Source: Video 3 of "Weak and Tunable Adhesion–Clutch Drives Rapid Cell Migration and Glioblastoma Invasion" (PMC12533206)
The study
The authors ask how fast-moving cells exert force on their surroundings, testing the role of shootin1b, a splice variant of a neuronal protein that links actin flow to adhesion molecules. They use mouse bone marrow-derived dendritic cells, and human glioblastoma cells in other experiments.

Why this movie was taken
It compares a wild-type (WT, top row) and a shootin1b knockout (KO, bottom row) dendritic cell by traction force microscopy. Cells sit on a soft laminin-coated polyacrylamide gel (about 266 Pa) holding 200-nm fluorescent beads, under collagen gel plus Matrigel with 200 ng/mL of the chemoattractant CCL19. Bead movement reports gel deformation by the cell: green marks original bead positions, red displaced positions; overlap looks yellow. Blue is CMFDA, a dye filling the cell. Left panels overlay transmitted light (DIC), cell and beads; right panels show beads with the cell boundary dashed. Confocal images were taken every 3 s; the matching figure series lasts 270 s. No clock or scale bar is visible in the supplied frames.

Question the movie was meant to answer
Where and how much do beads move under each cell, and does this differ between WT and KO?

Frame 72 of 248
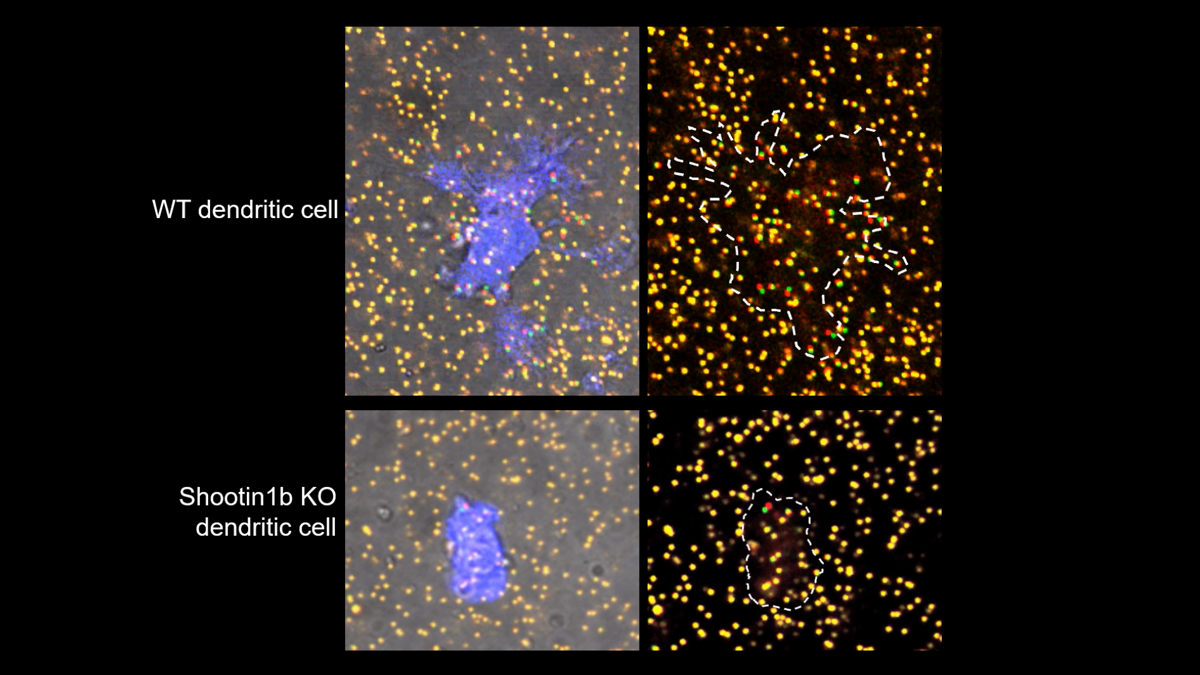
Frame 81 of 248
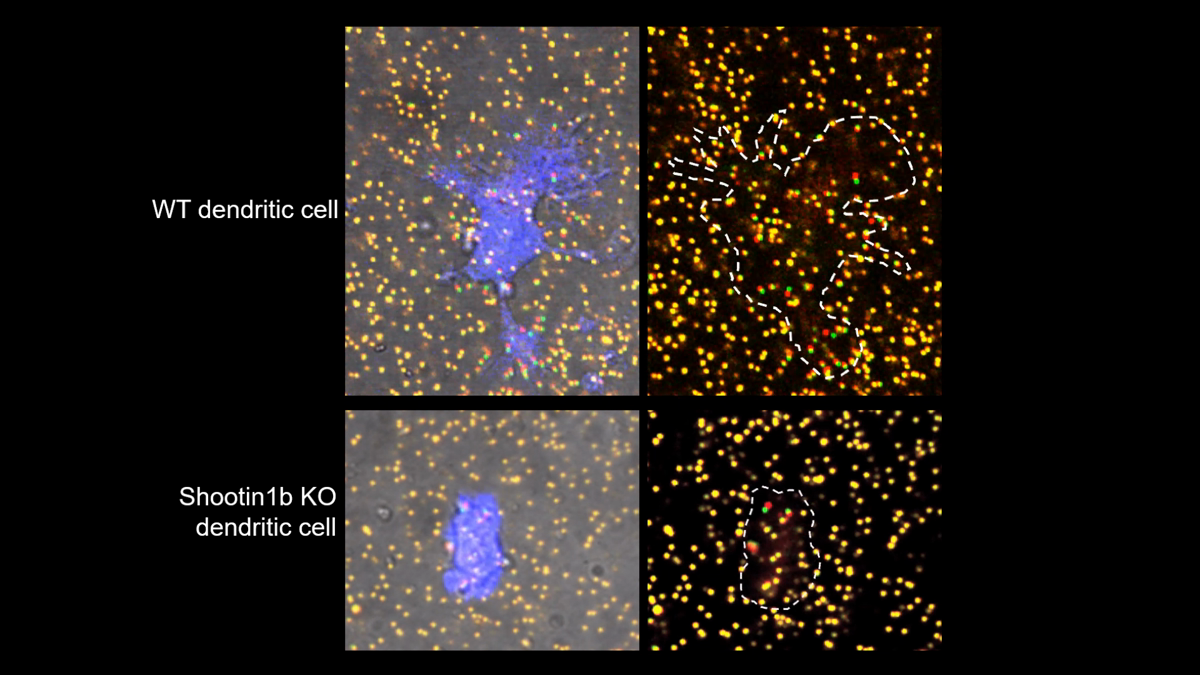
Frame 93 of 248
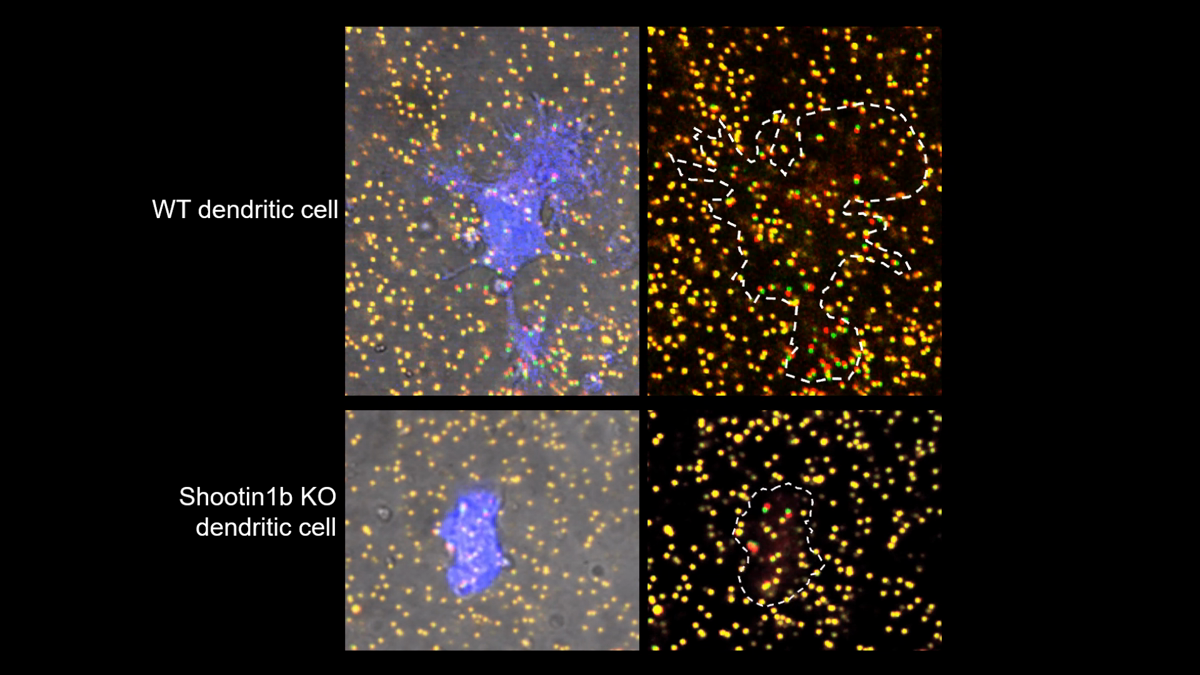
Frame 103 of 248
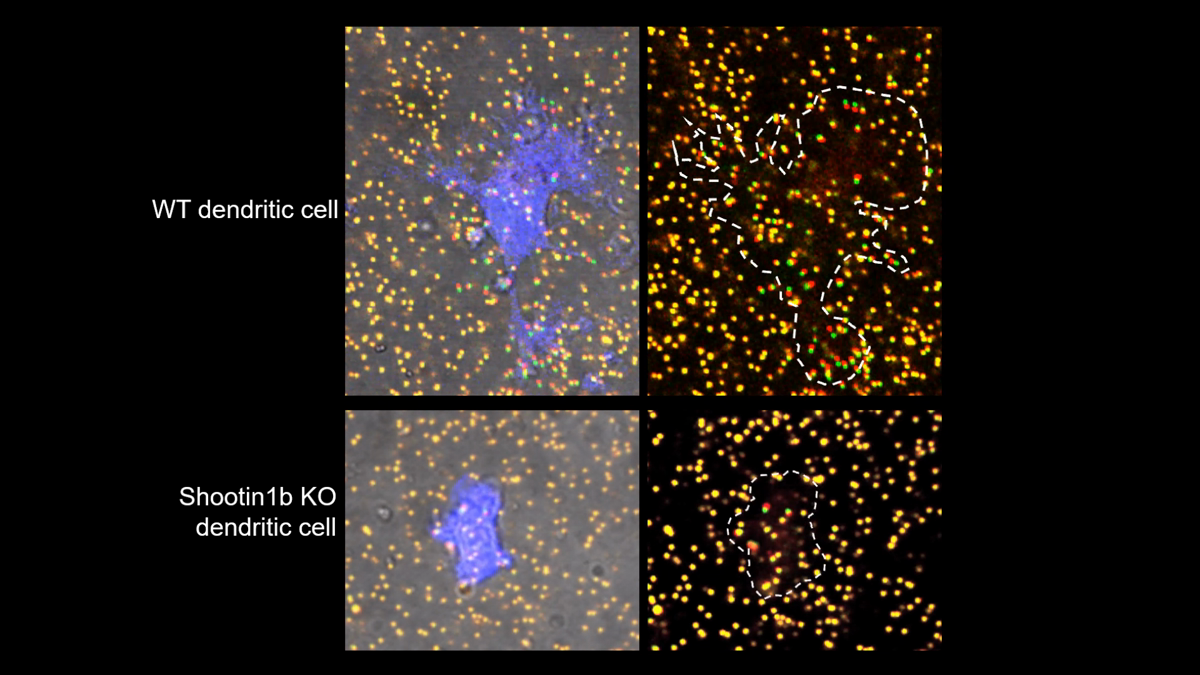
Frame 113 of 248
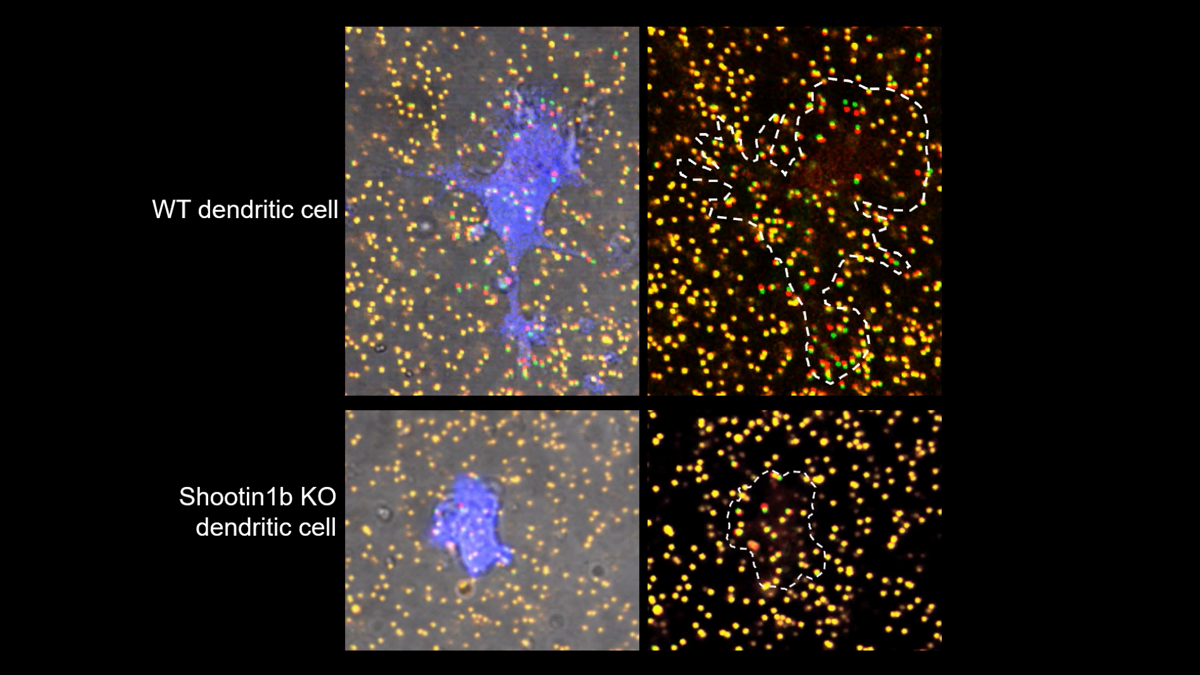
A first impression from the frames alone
A single contact site seems to be inherited from one front to the next, always pulled forward. A strongly separated bead pair appears at the flank of the growing fan around frames 69-72. It seems to stay at the same place on the gel until the last image, roughly 230 s by the summary's frame timing. The fan collapses, a narrow front forms and is abandoned, and a new lobe takes over around it. Throughout, the displaced bead lies toward the advancing side, opposite to beads under the leading tips. The notes describe this pair early on but do not follow it. Inference: a durable anchor is laid down at the side of a front, and the cell moves past it and pulls itself along it while leading-edge contacts turn over. Dendritic cell contacts are usually thought of as short-lived, so such persistence would be notable. A group of contacts replaced in place, or one bead held by strain from several sites, could look the same.

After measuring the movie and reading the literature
One gel spot stays pulled as fronts change
In one migrating immune cell, one bead in the gel stays pulled roughly forward for almost four minutes while the cell replaces its front twice, and it moves much more than the beads around it, which suggests a small local grip but does not show what holds it.

A fast dendritic cell is expected to grip weakly and let go quickly. The first reader saw one spot of gel that seemed to stay pulled forward while the cell built, abandoned and rebuilt its front. In the one cell where this could be followed, the observation holds for one bead: its upward pull is present in 68 of 68 image updates from frame 72 to 192, between 2.8 and 8.0 px (about 0.3-0.9 um by my scale estimate) and within about 21 degrees of straight up. No other bead takes over, and Video S1, the same cell, shows the same pair.

What speaks against a steady anchor comes first. The load falls from about 5.2 to 3.2 px and from 7.2 to 5.1 px before rising again, and before frame 62 the bead was near rest or slightly backward. So the pull is continuous only from about frame 62, and it is modulated.

I had explained the constant direction by the cell's general pattern: fronts pull back, rears pull forward, and the bead lies on the rear side. Two tests went against this. A fitted centre lay behind the bead in 67 or 68 of 68 updates, though that fit is crude. A signed test found no organised rear pull at all at frames 72-99, when the bead already moved 3.6-4.7 px almost alone; at frames 102-113 the turning line was 30 px behind it. From frame 116 a clear pattern exists, forward below and backward above, but the bead sits on the turning line itself and still moves about six times or more as far as beads at its height.

The better reading is a small local grip, joined later by the cell's wider rear pull, with which nearby beads are correlated. Whether it is one contact or several renewed in place is untested. A loosely held bead remains a serious rival, since it would also outrun its neighbours.

Persistent pulled beads are not peculiar to this site: 6 of 166 in this WT hull, 2 of 30 in KO, 5 of 37 in the EGFP control and 0 of 51 in the dominant-negative cell, one cell each. None of the others was tested for surviving front changes, and nothing follows about genotype.

The paper draws the arrow at this bead and reports rear centripetal forces, but no passage I read follows a site across fronts, and its Fig 1B kymograph shows another bead. Known work describes front and rear traction poles in amoeboid cells and podosome turnover behind dendritic cell fronts. The deciding experiment is to image L1, integrin and actin at such a site, with bead depth and a force-free reference, through a front change.

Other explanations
1. Rear side of the collective convergent field alone (about 15%). For: the paper's centripetal rear forces, arrows in Video S1, collective upward band from frame 116. Against: checks as above; cannot explain frames 72-113 (25 of 68 updates).
2. A bead loosely held or caught at the surface, exaggerating a weaker pull (about 20%). For: displacement far above neighbours throughout. Against: partial recoils; cannot be settled without z data or a cell-removal image.
3. Passive strain from distant sites (about 3%). Against: beads nearer to those sites move less.
4. Tracking swap, drift or display artefact (about 2%). Against: static green bead, small steps, low drift, same pair in Video S1.
Within the best explanation, one durable contact and contacts replaced in place cannot be separated. Needed tests that cannot be run here: adhesion-marker imaging at the site, bead depth, force-free reference image.

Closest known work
Nearest, opened: PMC12533206 (source, passages): same cell, same arrow at this bead; differs in not following the site across front changes.
PMC8666840 (opened, passages): amoeboid Dictyostelium and neutrophils show front and rear traction poles. Same: inward pull. Differs: other cells, no single site followed through several fronts in what I read.
PMC3037472 (opened, passages): in migrating dendritic cells new podosomes form at the front of a cluster while those at the back disassemble. Same: adhesion under an advancing dendritic cell front. Differs: turnover is described, no gel displacement.
PMC3609734 (opened, no match for lifetime terms). PMC1885947 and PMC3998073: abstract openings only.
Left as new: one bead, in one cell, locally pulled in one direction through two front changes.

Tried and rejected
Collective-field explanation as sole cause: dropped after checks. Outline-fill masks were far too small; replaced by convex hulls, which overcount area for the branched WT cell. Automatic tracks are unreliable where beads are close or dashes cross them, and some hull hits may be such errors. Persistence as a WT-only feature: rejected, KO also has 2 of 30. Dashes cross the site before frame 67, so early values are less certain. Searches for stationary traction sites in amoeboid cells found no direct match.

